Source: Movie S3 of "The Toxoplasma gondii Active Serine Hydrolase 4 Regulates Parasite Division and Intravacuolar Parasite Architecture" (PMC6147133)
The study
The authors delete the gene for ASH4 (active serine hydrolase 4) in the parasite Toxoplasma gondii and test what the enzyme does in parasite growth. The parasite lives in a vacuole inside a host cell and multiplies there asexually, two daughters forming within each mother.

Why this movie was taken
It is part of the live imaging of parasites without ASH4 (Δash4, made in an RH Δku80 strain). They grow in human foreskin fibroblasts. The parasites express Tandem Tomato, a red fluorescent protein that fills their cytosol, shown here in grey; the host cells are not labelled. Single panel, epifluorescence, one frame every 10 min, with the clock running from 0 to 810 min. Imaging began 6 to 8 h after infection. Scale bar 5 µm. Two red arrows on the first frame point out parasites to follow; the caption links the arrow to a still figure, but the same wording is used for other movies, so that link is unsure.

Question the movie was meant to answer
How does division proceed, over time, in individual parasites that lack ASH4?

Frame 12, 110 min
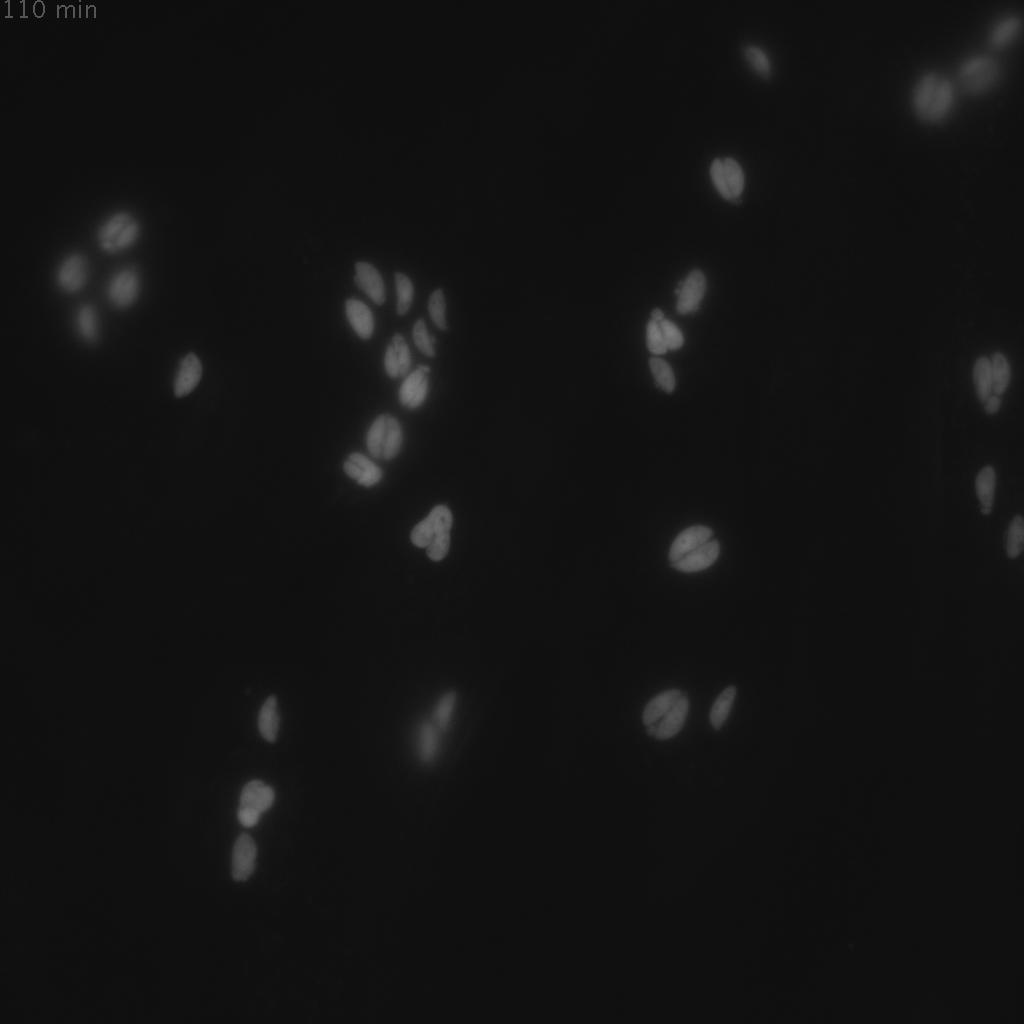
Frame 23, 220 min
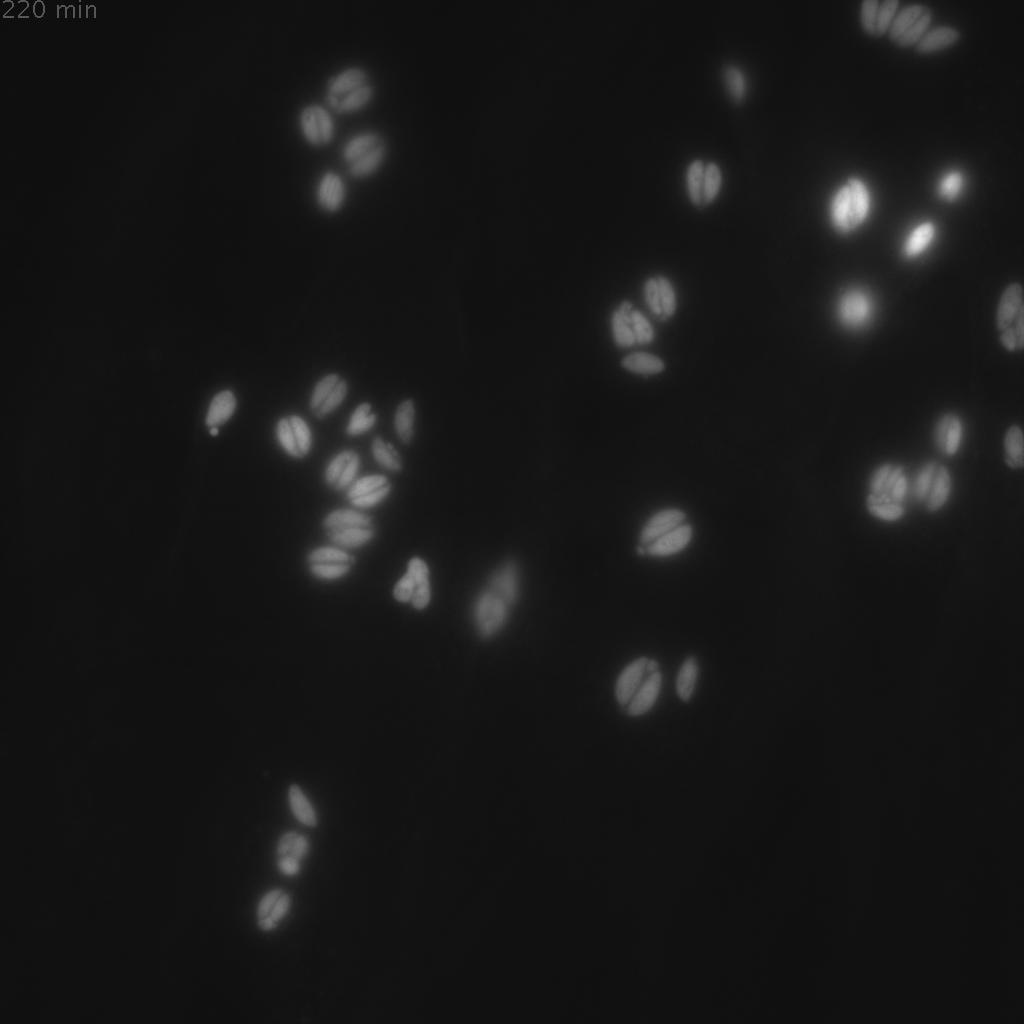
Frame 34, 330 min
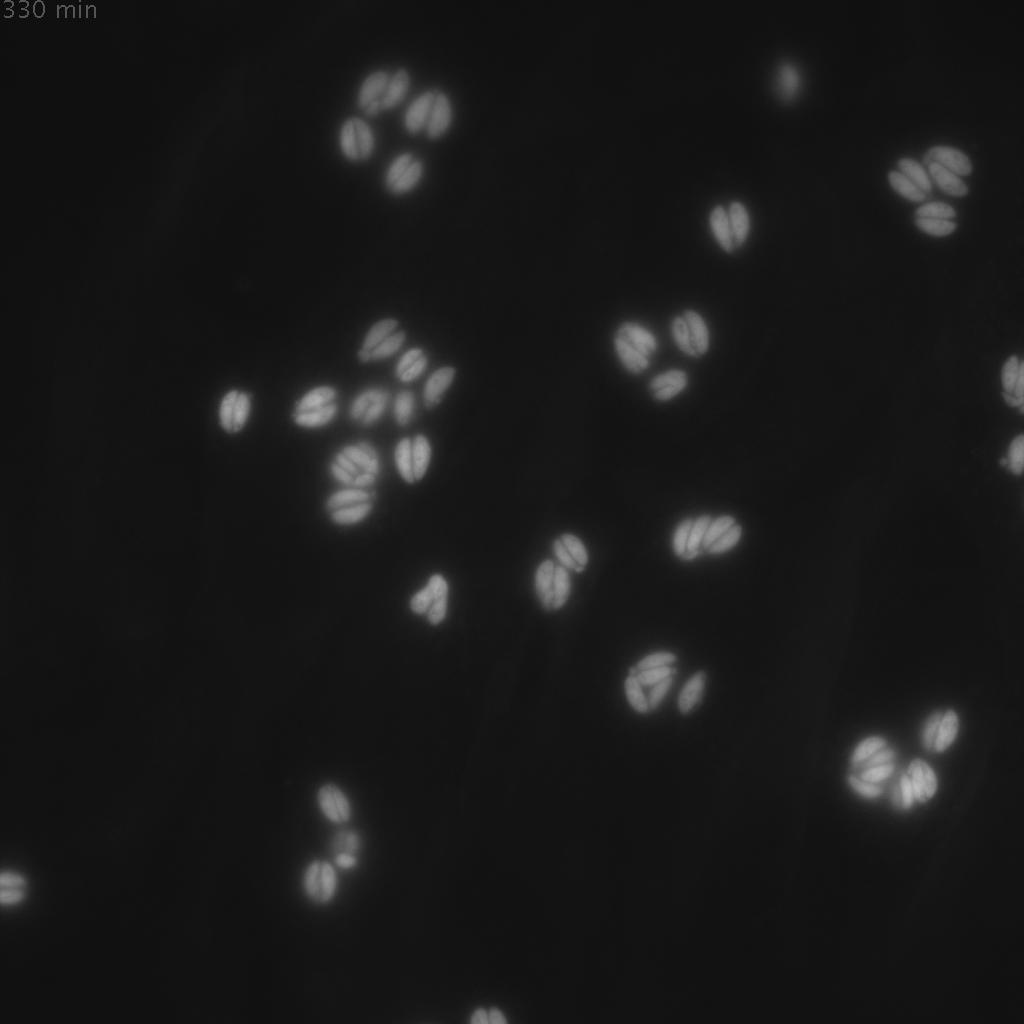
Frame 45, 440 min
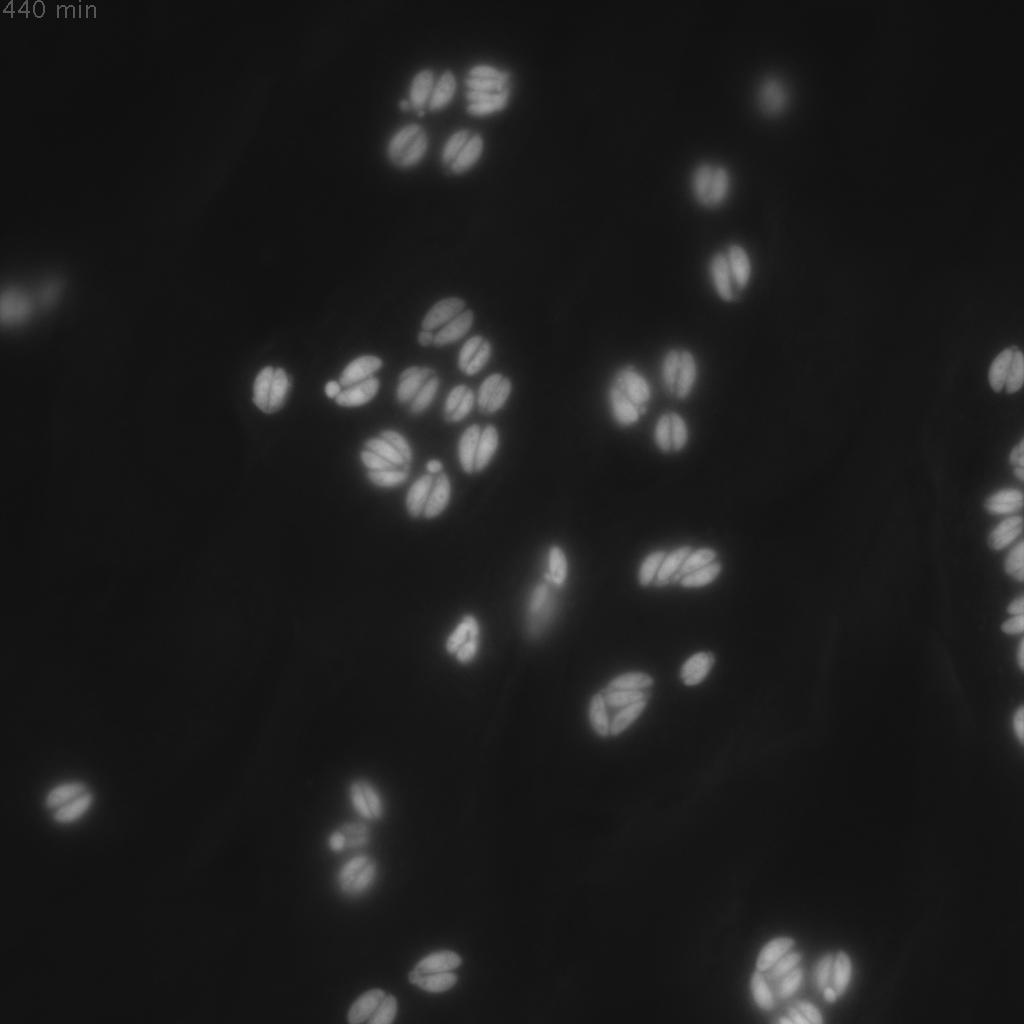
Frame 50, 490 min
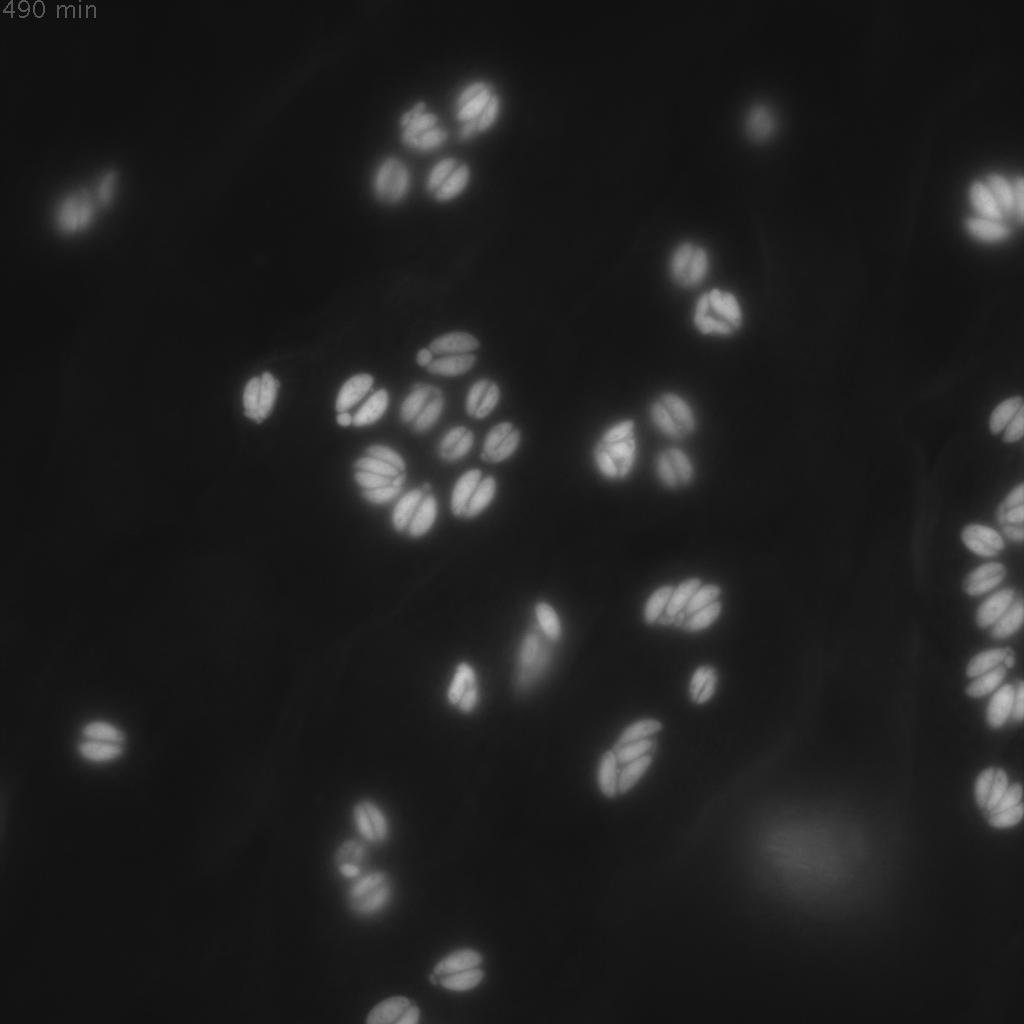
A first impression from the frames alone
One mother emerges at normal speed as a three-lobed body, then never multiplies although its Tandem Tomato keeps rising. Seen: the broad mother becomes lobed by 20 min and three-lobed by 40 min, about as fast as neighbours release daughters. It stays a small three-lobed wedge to 810 min, growing brighter and more compact while neighbours complete one to three rounds. Established: endodyogeny normally yields two daughters that take up most of the maternal cytoplasm. Inference: emergence can run its course while a later step fails, such as scission of the daughters, uptake of maternal cytoplasm or cell-cycle re-entry. A third daughter is also possible. Rising signal argues against simple lysis, though shrinkage of a stable protein's volume would also brighten it.

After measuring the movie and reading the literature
Parasite starts dividing, stalls as joined lobes
One Toxoplasma parasite lacking ASH4 was seen to begin splitting, freeze as a three-lobed body for over 12 hours and never multiply; the movie was published to show this kind of failure, and the body's brightening is no greater than that of its dividing neighbours.

What cannot be tested comes first: this one-colour film has no marker for daughters, DNA, membrane or survival, so the mechanism, the role of ASH4, and whether the body is arrested or dying stay open. The onset was seen in one parasite.

Toxoplasma builds two daughters inside a mother, which then disappears into them. In this mutant movie the upper arrowed mother starts and never finishes. A smooth pear shape at 0 min grows a lobe at 10 min, a second by 20-30 min, and is clearly three-lobed by 40 min. Three of three neighbours watched closely go from notch to parallel pair in about 20-30 min, so the start is about as fast. They finish as a pair with a small basal bleb; this body keeps a large third lobe, shrinks and does not divide again in over 12 h. By eye, 2 of 26 objects detected near the start of the movie are stalled lobed bodies, the other already lobed at 0 min.

The brightness argument is weak. Between 120 and 780 min its mean signal rises 2.01-fold, within the 1.05-2.27 of five usable neighbours, while its summed signal rises only 1.47-fold against their 2.81-5.57. A wild-type body that does not grow also brightens for hours and later dims with its field. Against this reading, in the first two hours the stalled body gained 2.65-fold in sum, more than the one neighbour measured then (2.1-fold), so early synthesis is not excluded. Retained signal argues against rupture, not against slow death.

The best reading is failed cytokinesis: two partly emerged daughters with the undivided mother as third lobe (about 75%, inferred). Three daughters (about 15%) are less likely because two lobes bud and the third is the tapered part of the mother. The lobes are blunt, and which end they come from is unsettled.

The paper already says that a small fraction of mutants initiated but failed to complete division, citing this movie, and shows incomplete furrows by electron microscopy. The Fig. 4A stills do not show this parasite. Only the timing, lobe count and signal curve of this event are unreported.

Joined daughters are known from MORN1 and DCS/PP2A-2 mutants, which keep cycling; mothers with extra daughters are known too. The permanent stall differs, but one possibly dying cell cannot establish a checkpoint. No persistent three-lobed body was found in the two other movies, though blurred and merged tracks make that weak. The result is true, mostly published and of low interest.

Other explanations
Shape readings, exclusive of the best one:
- Three daughters from one mother, about 15%. For: three lobes of similar width; such divisions occur at a low level in wild type. Against: two lobes bud and the third is the tapered part of the mother. Needs IMC3 and DNA.
- Normal pair plus an unrelated overlying parasite, about 3%. Against: all lobes come out of one smooth outline within 40 min and stay together throughout.
- Focus or drift artefact, under 2%. Against: sharp outline; neighbours in the same frames divide.
- Another malformation, about 5%.
Cause, a separate question: a sick or dying parasite independent of ASH4 is possible and cannot be told from a mutant effect. For: shrinkage, nearly flat sum after 2-3 h, a non-growing body in wild type. Against: signal kept for 13 h, which argues against rupture but not against slow death. A distinct checkpoint between emergence and cell-cycle re-entry is not supported: a failing cell would also not re-enter.

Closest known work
Nearest: PMC6147133 (source, opened). Same movie, same conclusion that division starts and is not completed. Left as new: only the description of one event (lobes at 10-40 min, stall over 12 h, summed signal nearly flat).
PMC2924399, MORN1 null (passages opened): daughters conjoined at their bases. Differs: they keep budding, to 16 heads, and no maternal remnant is discerned.
PMC11377541, DCS/PP2A-2 (passages opened): abscission fails but cycles continue; it notes that other cytokinesis mutants with IMC defects often give non-viable progeny, which is nearer to this.
PMC12425318, PP2A-2 (passages opened): daughter emergence and separation impaired.
PMC5698556, OTUD3A (passages opened): 3-5 viable daughters in the mutant; deviations at a low level in wild type.

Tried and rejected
Rising Tandem Tomato as proof of ongoing synthesis: rejected as specific evidence.
Automatic tracking of the wild-type body jumped to a cluster; discarded, four hand-located frames used instead.
Field tracking: of 23 S3 tracks, four drifted to empty background (8, 10, 11, 12), one was lost and defocused (18), and several merged into the same cluster (for example 2-6, 9, 15) or switched object (19, 21, 22; 1 and 7 end on one vacuole). Only five were used as neighbours; object 13 sits in a crowded cluster and its mask may include others.
Point samples of the lower arrowed body are hand-placed and contaminated; not relied on.
Frame 1 field median was spoilt by arrow and scale bar.
Rates in wild type against mutant: not estimable.

